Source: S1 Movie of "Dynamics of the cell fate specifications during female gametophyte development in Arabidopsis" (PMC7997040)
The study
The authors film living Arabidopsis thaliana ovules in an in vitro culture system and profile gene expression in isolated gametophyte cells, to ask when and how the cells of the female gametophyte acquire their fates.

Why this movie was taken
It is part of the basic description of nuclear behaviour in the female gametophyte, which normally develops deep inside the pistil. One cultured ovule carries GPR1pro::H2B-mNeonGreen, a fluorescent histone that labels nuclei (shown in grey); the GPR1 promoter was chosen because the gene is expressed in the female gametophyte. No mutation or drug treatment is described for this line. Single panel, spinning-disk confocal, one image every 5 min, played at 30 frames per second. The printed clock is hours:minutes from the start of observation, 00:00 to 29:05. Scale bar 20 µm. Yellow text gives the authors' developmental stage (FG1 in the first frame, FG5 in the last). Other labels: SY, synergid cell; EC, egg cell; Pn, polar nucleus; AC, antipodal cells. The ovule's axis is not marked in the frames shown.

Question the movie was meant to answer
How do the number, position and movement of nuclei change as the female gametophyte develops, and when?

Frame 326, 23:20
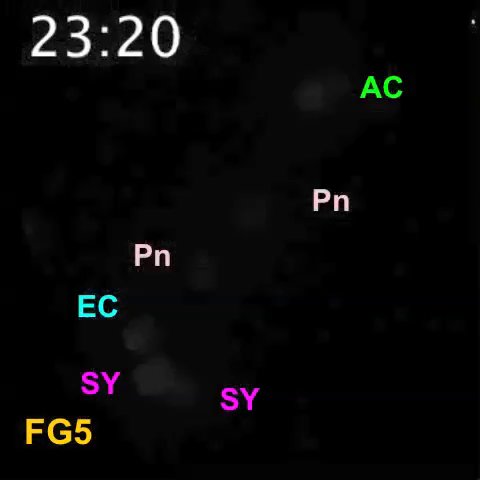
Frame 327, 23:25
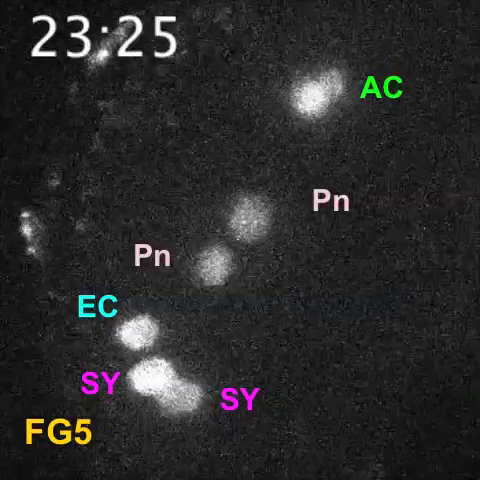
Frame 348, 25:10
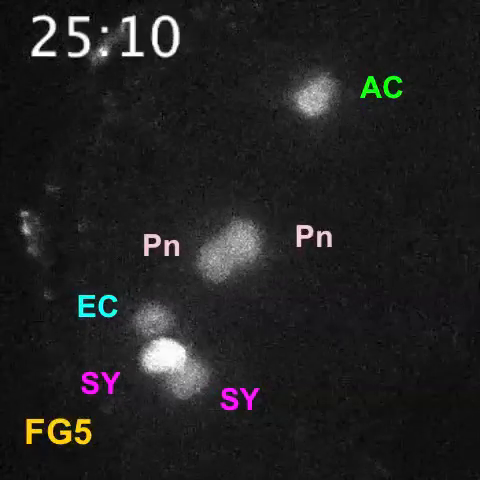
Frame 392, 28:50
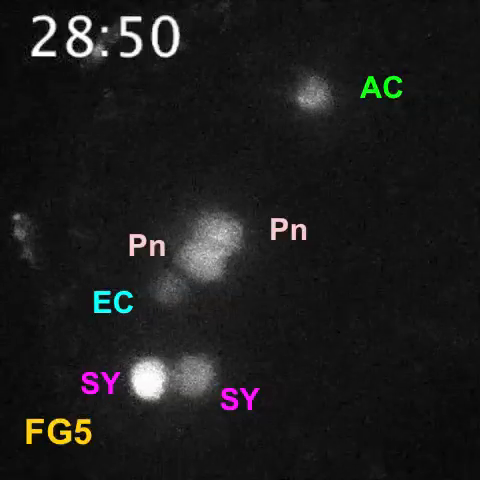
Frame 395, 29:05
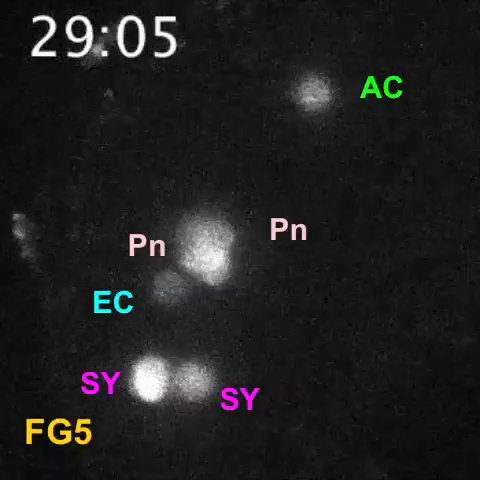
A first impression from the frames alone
The egg nucleus loses H2B reporter signal before it migrates, while its neighbours do not. Frames: at 23:25 the egg nucleus is nearly as bright as the brighter synergid nucleus. By 24:55 it is clearly dimmer while almost touching it, and by 28:50 it is the faintest labelled nucleus. The synergid stays near saturation and the nearby polar pair stays clear. The notes put the start at about 23:30, before the egg nucleus travels toward the polar nuclei. Established: egg and central cell chromatin differ in histone variants and transcriptional state. Inference: promoter shut-off, selective histone turnover, or sinking in depth could explain it. If biological, it would be an egg-specific change preceding its polarised placement.

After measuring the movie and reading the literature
Egg nucleus dims as it moves, cause unresolved
In the one filmed Arabidopsis ovule the egg nucleus becomes the dimmest labelled nucleus, but its lasting fade begins once it is already moving, and the movie cannot tell a real loss of labelled histone from light lost as the nucleus sinks deeper.

After the third division the egg nucleus, two synergid nuclei and a polar nucleus sit together at the micropylar end. The first reader saw the egg nucleus fade and proposed an egg-specific change that precedes its movement. The evidence is one egg in one ovule. Depth, a second histone label and a second ovule would be needed to settle the cause, and none is available here.

What is seen: the egg's core falls from 180 to 67 grey levels between 23:00 and 29:05, and its summed light on the free side falls to 33-40%. Synergid 2 is unchanged and the polar pair rises, so two of three usable references hold; the antipodal spot falls to 0.62. The bright synergid is clipped and is no reference.

The claimed order does not hold up. The dip at 23:35-23:55 recovers by 24:10. The lasting decline begins about 24:20-24:30, after the egg has moved roughly 2 um. Three other change-point fits hit the early edge of the window, so onset is not sharply fixed.

The cause is untested. I expected blur to show the egg sinking. The egg does soften, from about 1.8 to about 3.4 pixels, but blurring the early egg by that much keeps 94-98% of its core brightness, sharp and soft late frames are equally dim (18 and 20 of 38), and synergid 2 is as soft or softer and stays bright. Those results count against my optical reading. What remains for it is indirect: the early dip reverses, and in this same movie sister nuclei differ by a third to a half in brightness without any likely histone difference. Loss of light in overlying tissue can dim a nucleus without strong blur, and projections hide depth. I still favour it, at only about 45%. Promoter shut-off with loss of old histone, or removal of this histone from egg chromatin, together make a similar share.

S2, a different promoter in another ovule, shows a stable egg nucleus to about 6:40 and then a fall to 0.59 by 9:25. The stable phase argues against early general H2B removal; the late fall could be defocus or a partial repeat.

The paper shows the movie in Fig 1 up to 24:00 and gives no intensities. The nearest known result is that native HTB1-RFP is not detected in egg or central cell; only the time course here would be new. Summed egg signal against z position in the authors' 37 original stacks would decide it.

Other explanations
GPR1 promoter shut-off in the egg plus loss of existing H2B: about 30%. For: integrated loss not explained by blur; synergid 2 flat and polar pair rising. Against: reversible early dip; core histones in non-dividing nuclei are usually stable (established); GPR1 promoter and protein are reported in the embryo sac to FG7, with no egg-specific shut-off in the passages read. Untested directly.
Selective eviction of HTB1-type H2B from egg chromatin: about 15%. For: own-promoter HTB1-RFP not detected in the mature egg. Against: it is not detected in the central cell either, whose nuclei stay bright here; in S2 the egg is still stable at about 6:40, when this egg is at about half. S2 has another promoter and ovule, and its late fall to 0.59 could be counted for this rival.
Dilution by nuclear growth: under 5%; fitted radius about 15.6 px early, 13.9-16.5 px later.
Bleaching or display scaling alone: about 5%; synergid 2 is flat and the polar pair rises, so neither alone works.
Mis-tracking: unlikely; the egg is separately visible.

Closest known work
Nearest: PMC7410336 (passages opened): H2B variants differ between egg and central cell; HTB1-RFP under its own promoter detected in neither. Same: H2B composition is cell-type specific. Differs: static, native promoters. Left as new: only the time course of dimming in one egg.
PMC7997040 (opened): source; fading not mentioned.
PMC5486124 (passages opened): GPR1 promoter/protein in the embryo sac to FG7; no egg-versus-synergid time course in the passages read.
PMC10756760 (passages opened): proposes a quiescent mature egg; cell-cycle markers, not H2B.
PMC7600056 (abstract only): H3.1 eviction in the megaspore mother cell; different histone and cell.

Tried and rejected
My first version used edge softening as support for sinking; a bootstrapped per-frame test with positive and negative controls (dimmed early egg keeps width 1.79; blur of sigma 2, 4, 6 gives 2.23, 3.14, 4.17) showed the egg softens (1.8 to about 3.4) but that this does not track or explain brightness, so I withdrew it. The seven-frame averages were also inconsistent (sharp at 360-367 and 374-381 although dim). Synergid 1 as reference (clipped). Three of four intensity change-points (window edge). Automatic two-peak tracking in S5 (unreliable). S4 and S7 as histone controls. A check failed on a formatting error and was rerun as 39. Frame 326 (dark) removed.

